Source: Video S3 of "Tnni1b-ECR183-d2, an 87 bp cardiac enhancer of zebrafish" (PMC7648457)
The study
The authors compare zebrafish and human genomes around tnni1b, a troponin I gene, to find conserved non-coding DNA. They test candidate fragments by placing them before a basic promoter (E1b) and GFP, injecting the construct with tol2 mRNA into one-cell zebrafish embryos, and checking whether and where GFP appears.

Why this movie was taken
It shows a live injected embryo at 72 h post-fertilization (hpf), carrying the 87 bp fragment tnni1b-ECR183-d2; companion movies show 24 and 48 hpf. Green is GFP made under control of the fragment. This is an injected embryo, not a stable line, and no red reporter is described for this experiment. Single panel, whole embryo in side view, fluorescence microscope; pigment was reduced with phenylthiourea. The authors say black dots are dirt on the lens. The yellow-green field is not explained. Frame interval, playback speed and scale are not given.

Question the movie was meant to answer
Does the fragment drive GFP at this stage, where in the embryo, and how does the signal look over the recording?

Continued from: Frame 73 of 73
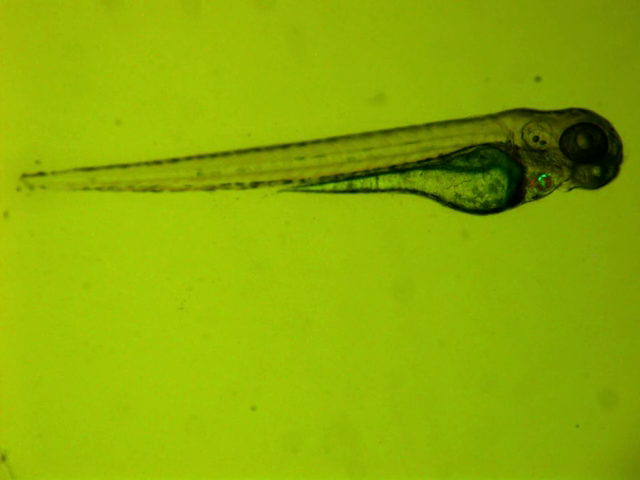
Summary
In the heart, calcium releases the troponin brake so that muscle cells can shorten and pump blood. Troponin I is the brake's inhibitory part. Here the 87 bp fragment apparently works as a switch that heart activators can use: with E1b, it drives GFP in a small, broken set of cells beneath the ear. The gaps probably reflect mosaic DNA inheritance in an injected embryo.

From frame 1 to 73, GFP stays in these cells while the heart beats three times, about 22 frames apart. Each beat runs in the same order. Blood nearer the yolk, probably visible through haemoglobin, pales first (frames 9 to 12, 29 to 34 and 51 to 56), most simply as the atrium contracts. The lower labelled cells then shift slightly toward the yolk and look fainter as that pool refills (from frames 13, 35 and 57), probably as the ventricle contracts, and they recover within a few frames, too fast for GFP loss and resynthesis. The upper cells hardly move. Between beats (frames 19 to 28, 41 to 50 and 61 to 73) the heart rests. The eye, otoliths and yolk hold still throughout. Without a frame interval, beats per minute cannot be read, and because many images of the heart are repeats, faster beats cannot be fully excluded.

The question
Partly answered. GFP is present at 72 hpf in part of the heart in every frame. Its lower part moves with the heartbeat, without lasting gain, loss or spread. No comparable signal appears in trunk muscle, though the bright field could hide weak expression, and the yolk glow is unexplained.

The movie makes the ventricle the more likely chamber but does not prove it, or that the cells are muscle. One injected embryo, without an E1b-only control here, cannot separate fragment activity from promoter background or insertion-site effects. Long-lived GFP may also report earlier activity, so the fragment need not be active at this moment.

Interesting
1. The labelled cells lie on the yolk-facing side of a blood-filled chamber (frames 29, 54). They may be in the ventricular wall near its junction with the atrium, which could explain why the upper cells hardly move. Confidence is moderate. In the companion 48 hpf movie the label is again a few cells on the yolk-facing side of the heart. A stable line crossed to a myocardial reporter, with atrial antibody staining, would test both chamber and cell type.

2. The pool toward the yolk covers about a third less area in frames 32 and 54 than in the rest before them. In frames 35 and 57 it refills as the blood below the GFP hook lightens slightly. This fits alternating atrial and ventricular contraction, known in larval zebrafish, where atrial contraction does most of the ventricular filling (PMC8771564). Confidence is fairly high for the atrial pool, and low to moderate for ventricular emptying, because that change is small. Timed, high-speed imaging with labelled red cells would show how much blood each chamber moves.

3. The yolk glows diffusely throughout, about equally at its centre and edges once the darkness of the edges is allowed for. Autofluorescence is likely, as reported for the yolk below the heart at this age (PMC8771564), but reporter expression in the yolk syncytial layer, the nucleated layer around the yolk, is possible. Confidence is low to moderate. Uninjected and E1b-only siblings, spectral imaging and gfp in situ hybridisation would distinguish these.

